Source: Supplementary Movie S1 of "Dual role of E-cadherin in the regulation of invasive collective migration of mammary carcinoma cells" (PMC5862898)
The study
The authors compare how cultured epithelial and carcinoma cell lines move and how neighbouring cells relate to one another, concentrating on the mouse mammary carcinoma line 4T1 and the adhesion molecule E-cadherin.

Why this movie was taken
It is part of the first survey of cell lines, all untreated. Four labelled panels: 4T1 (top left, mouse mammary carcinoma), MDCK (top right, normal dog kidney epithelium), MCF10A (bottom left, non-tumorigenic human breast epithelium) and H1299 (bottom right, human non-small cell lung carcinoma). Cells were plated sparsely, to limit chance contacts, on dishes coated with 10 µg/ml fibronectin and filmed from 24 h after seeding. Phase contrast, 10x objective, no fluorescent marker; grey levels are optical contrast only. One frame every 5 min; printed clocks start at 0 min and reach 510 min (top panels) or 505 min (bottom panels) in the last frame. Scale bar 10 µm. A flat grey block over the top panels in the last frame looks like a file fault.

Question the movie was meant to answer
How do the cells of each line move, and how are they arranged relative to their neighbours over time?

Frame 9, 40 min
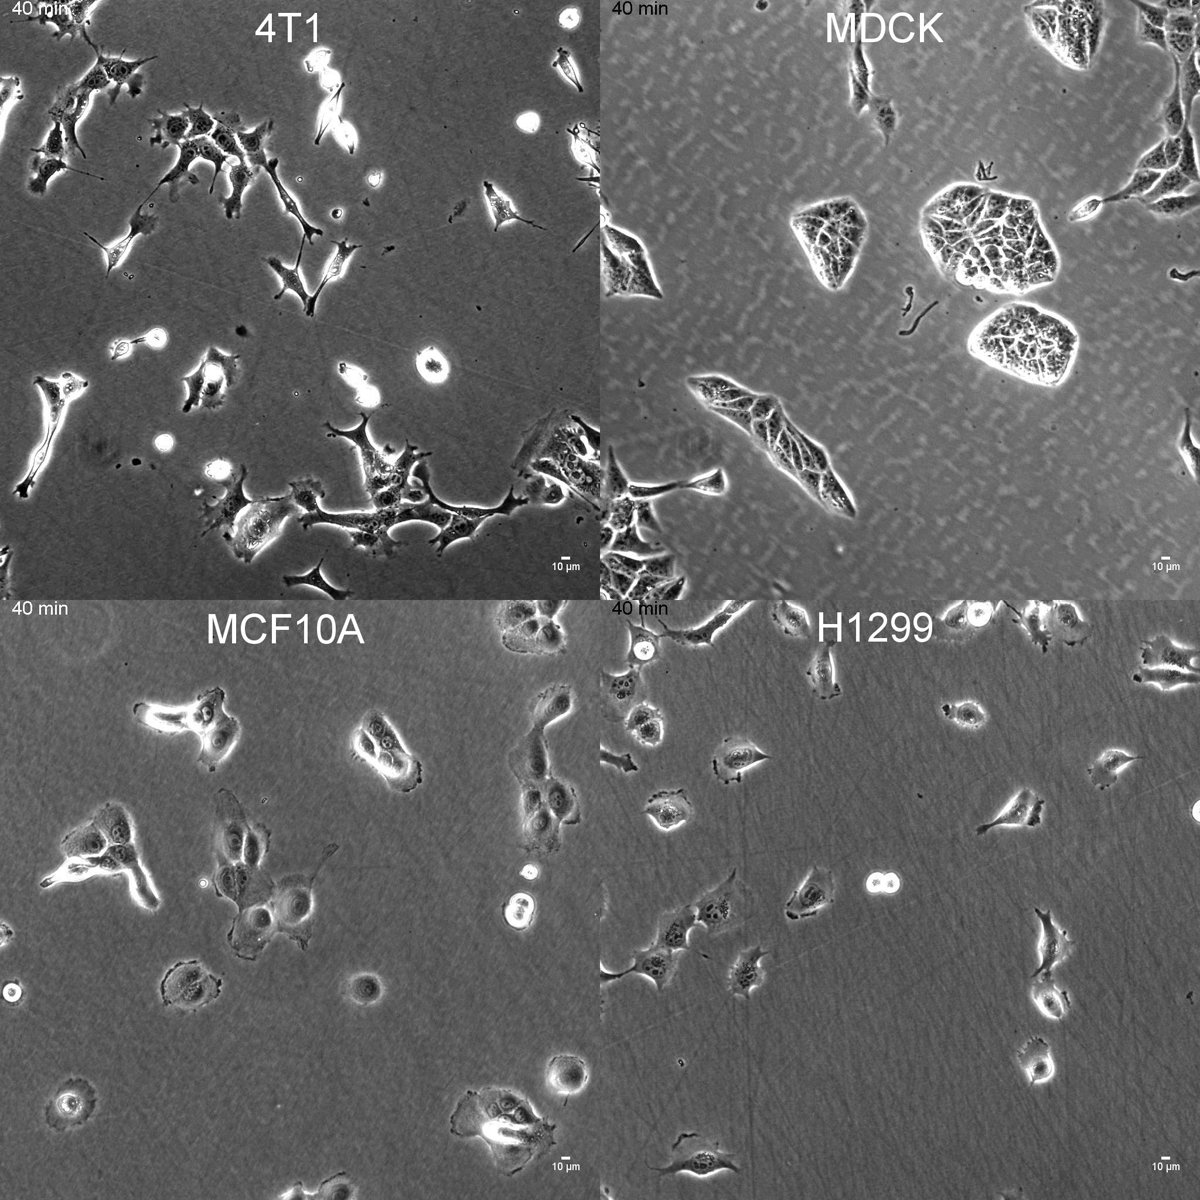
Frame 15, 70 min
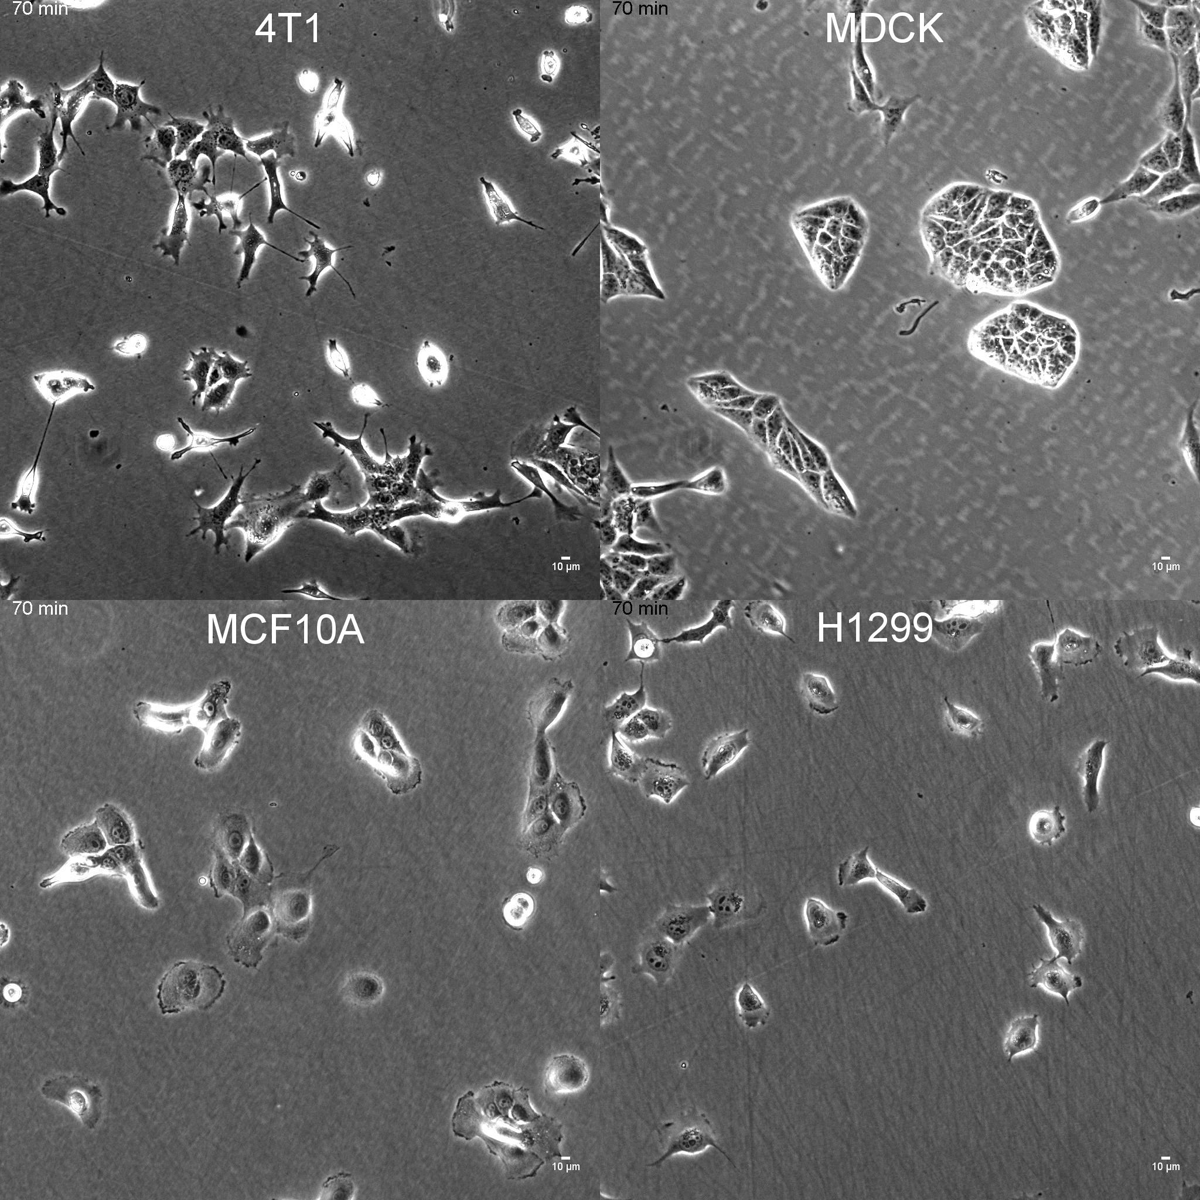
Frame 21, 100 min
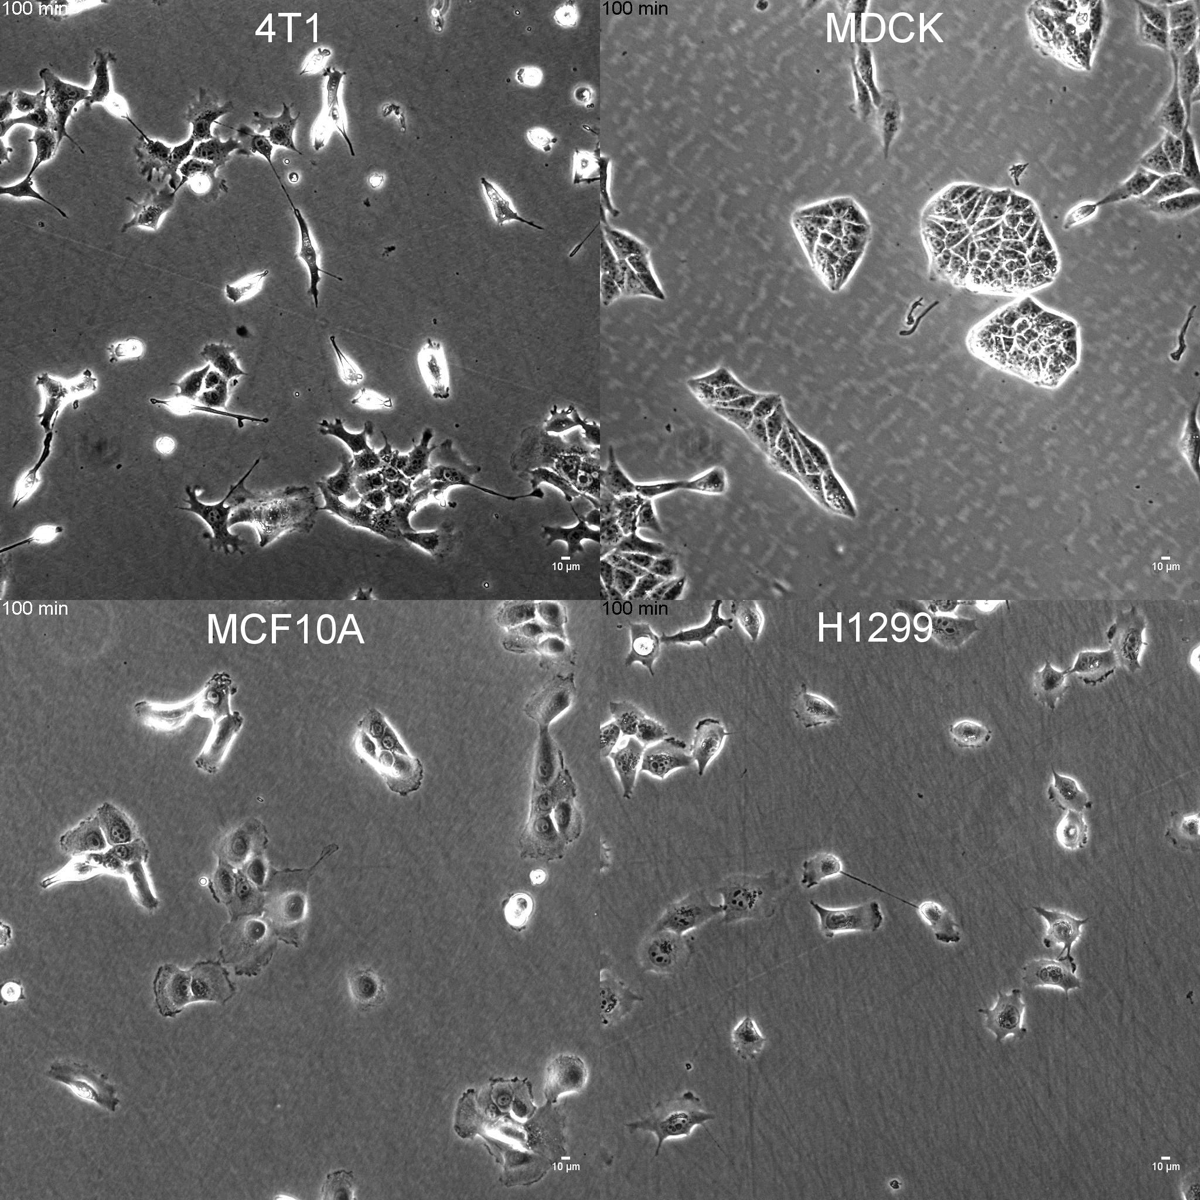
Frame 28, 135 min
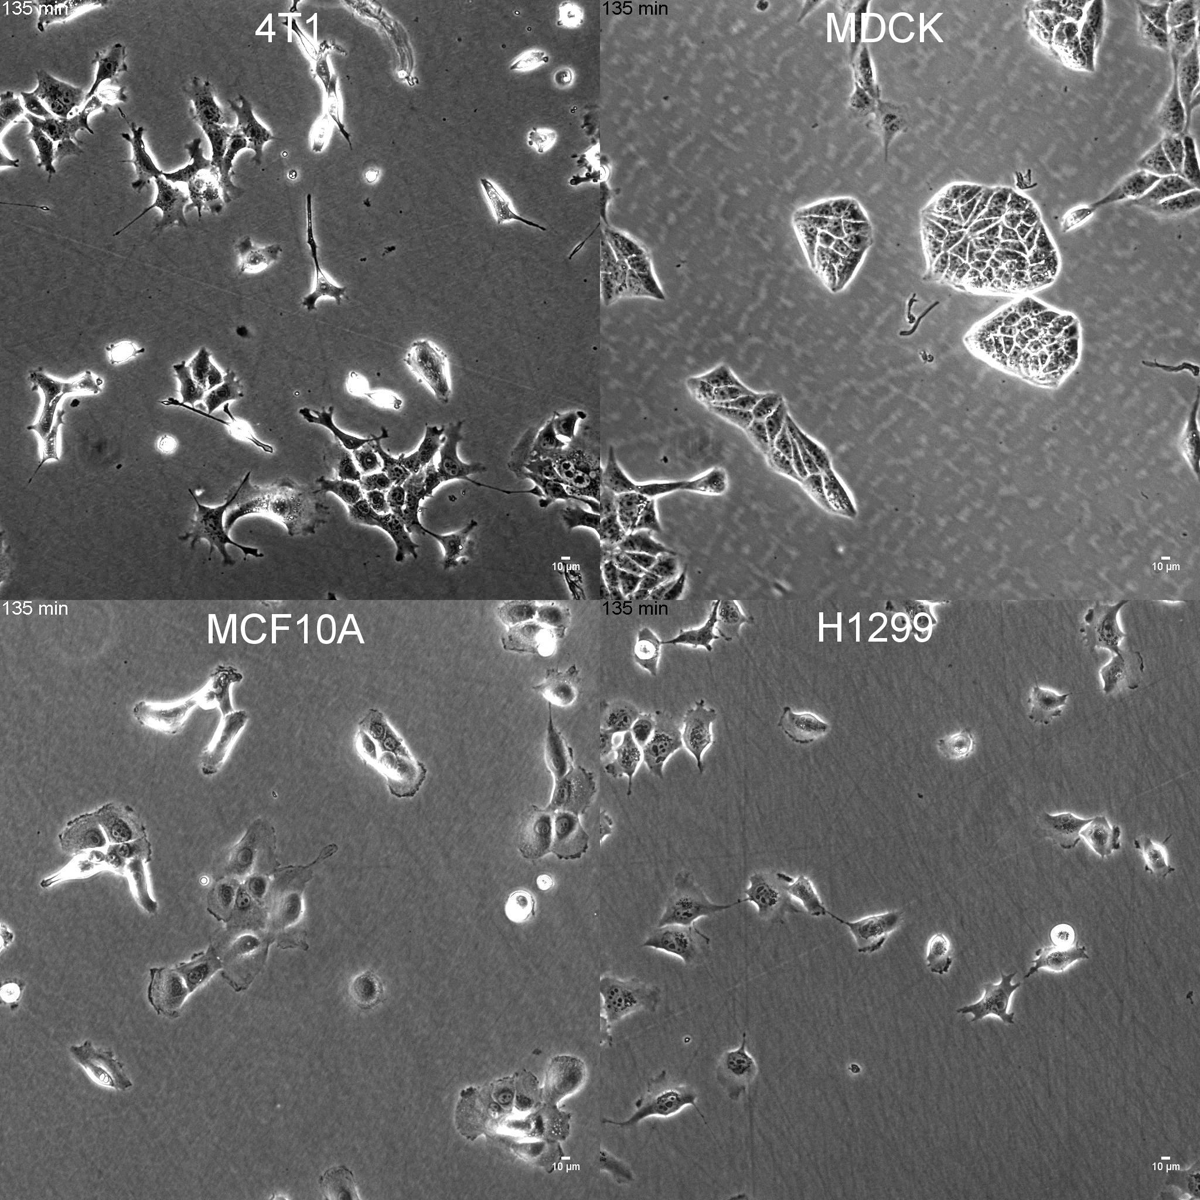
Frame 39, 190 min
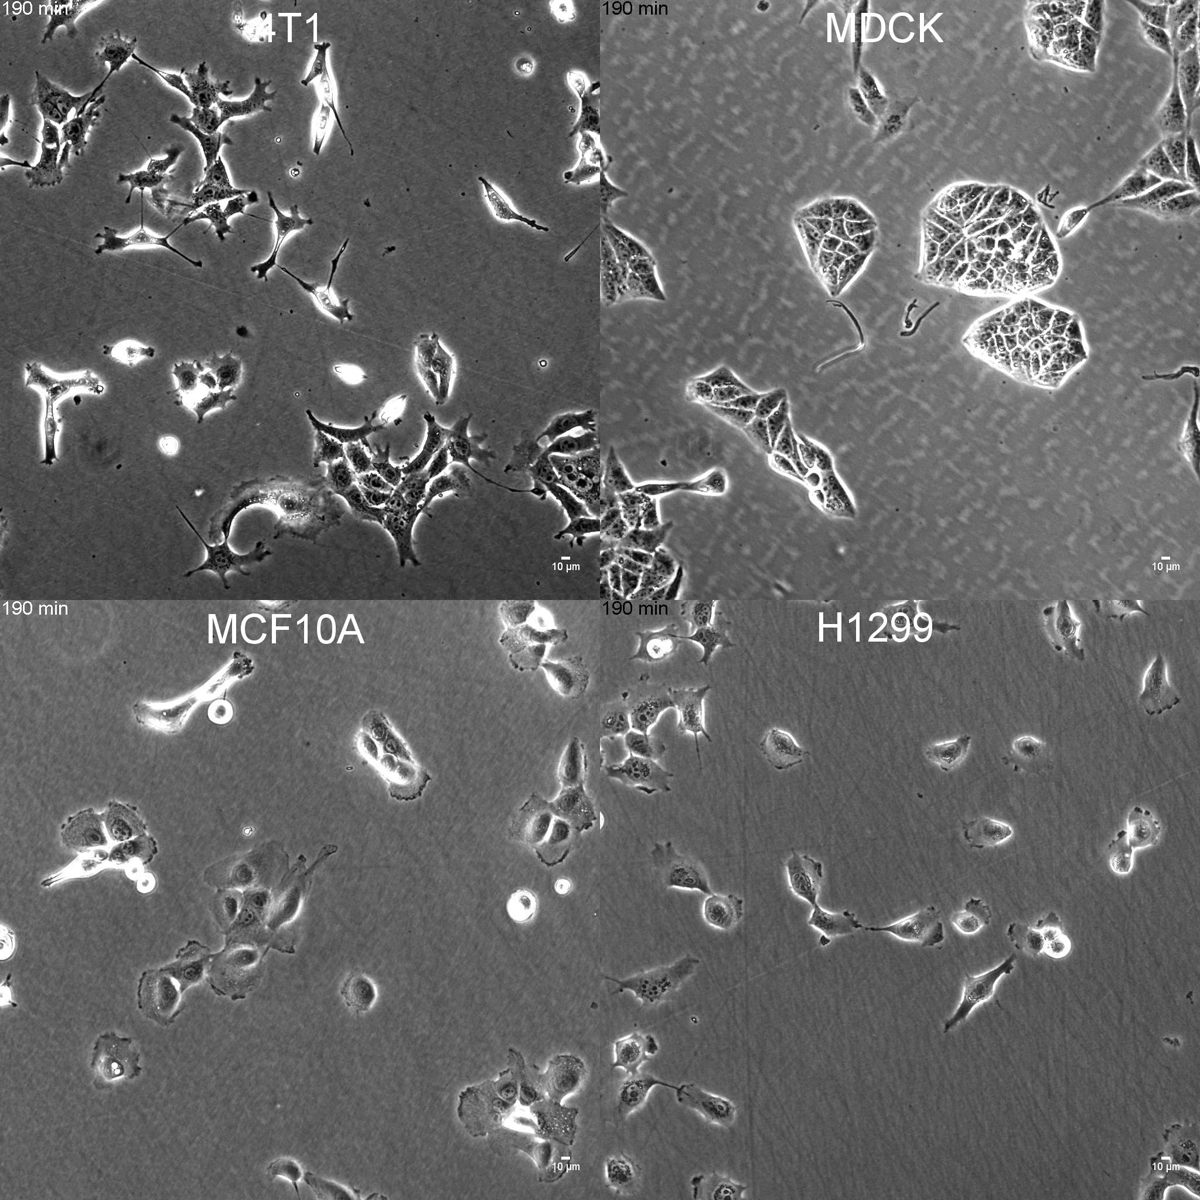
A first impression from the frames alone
Tethered cells often round up just before being drawn back to their group. Several tethered 4T1 cells round or shorten and then lie against their neighbours soon afterwards: about 50 min, 285-300 min and 350-360 min. An H1299 thread shortens as its rounding cell reaches the chain at about 345-350 min. Inference: when a cell loses substrate grip, a tether already under tension wins and hauls it in, so adhesion switching decides reunion or loss as much as junction strength does. Counter-cases exist: the cell on the beaded thread (400-425 min) respreads and elongates instead, and other tethered cells break free. The instances were picked by eye.

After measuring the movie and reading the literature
Dividing cells are occasionally reeled in by tethers
Two cells joined to a neighbour by a thin thread were drawn against it as they rounded up to divide, but in the H1299 line only 1 of 5 such threaded cells was drawn in, and other cells came back without rounding.

What is missing comes first. No force was measured, no thread was cut, and at five-minute steps the order of area loss and tether shortening cannot be resolved. The count speaks against a rule: of five clear H1299 cells that rounded while threaded to a neighbour (Movies S1 and S6), one was brought in.

That one is striking. While spread, it stayed about 88-91 px from its neighbour. Its outer foot then vanished, its area more than halved within two frames, and the distance fell to 26 px in 25 min along a thread visible until contact. Only a passing bright object moved as far among discs in the H1299 panels. What the first reader missed is that the cell then divides. A 4T1 cell at 285-300 min does much the same: it becomes a disc, moves against the cluster while its neighbour also shifts, and splits. So in the two clear cases the 'adhesion switch' is entry into division. Mitotic cells are known to weaken attachment to matrix and strengthen attachment to neighbours, so collapse towards a neighbour is expected. Whether the thread pulls is untested.

A third 4T1 cell (80-95 min) is drawn onto the cluster as it rounds, but its division is unclear.

Other evidence is against the reader's rule. The 50-min cell extended a fan towards the cluster before becoming compact and was spread again within ten minutes, so it looks like crawling. A spread 4T1 cell shortened its distance from 74 to 34 px without rounding. The 350-360 min cell rounded onto a neighbour it already reached. Two 4T1 cells rounded after losing their threads and ended away from the cluster. One S8 control cell rounded and lost its thread, and one E-cadherin-induced H1299 cell rounded and divided with its thread intact, without being brought in. No clear haul-in was found in S6 or S8; not every track was inspected.

The source paper reports that about half of 4T1 tethers complete a departure-return cycle and attributes return to active crawling; Fig 2 shows a spread cell returning. Fig S1 shows this experiment only as stills and neighbour distances. The passages read do not connect return with rounding or division, and searches found no such report.

Verdict: a real but occasional event, two clear cells, mostly explained by mitotic rounding with a kept neighbour attachment. It is not shown to decide reunion or loss.

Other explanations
A. Active crawling back with a reversed lamellipodium (source paper's view): fits the 50-min cell and the frame 19-24 spread cell; no lamellipodium is seen on the H1299 disc while it moves. About 75% for ordinary 4T1 returns (inference; returns were not censused).
B. Loss of grip in general, not division, triggers reunion: possible for frames 17-19 and the 350-360 min cell, but rounded cells also lose the thread or stay put, and order is unresolved. About 10% as a general rule.
C. Chance plus neighbour movement, with instances picked by eye: contributes in 4T1, where the anchor moves; unlikely for H1299 (62 px approach in 25 min against). About 10% for the two clear cases; likely for 'often'.
D. Dying or floating cells drifting into contact: excluded for the two clear cases, which divide. The S6 DOX drifting object moved 35 px, so a large shift alone proves nothing.
E. Halo growth making a cell seem to touch: cannot give tens of pixels of centre movement.

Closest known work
Nearest opened: PMC10104879 (opened): mitotic cells weaken ECM adhesion and strengthen adhesion to adjacent cells, with junctions kept (HeLa, MDCK, MCF7). Same principle. What is left as new is only seeing a threaded cell brought to its neighbour during mitotic rounding, in 2 cells.
PMC5862898 (source, opened): same tethers and returns; return put down to active crawling.
Abstracts only, not opened: PMC9106588, CDK1-driven focal adhesion loss at mitotic entry; PMC10165398, partial adhesion loss triggers interphase rounding; PMC7614879, Ras severs mitotic retraction fibres; PMC5702049, basal tethering and daughter separation in organoids. None describes hauling along an intercellular thread in its abstract. Two further searches returned none.

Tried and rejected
No shuffled control, tether census or 4T1 rate: too few scorable threaded roundings, and the disc detector caught many loosely attached bright 4T1 cells (80 raw tracks). Texture segmentation failed once the H1299 cell touched its neighbour (7058 px at frame 71), so later areas were dropped. Segmented area and brightness are affected by halo; brightness within 25 px did not mark rounding. S8 shEcad has too many clumped bright cells to serve as a clean tether-free control. S3 opened at 335 x 346 px and not analysed. The five H1299 cells were chosen by eye from detector strips and then re-viewed enlarged.

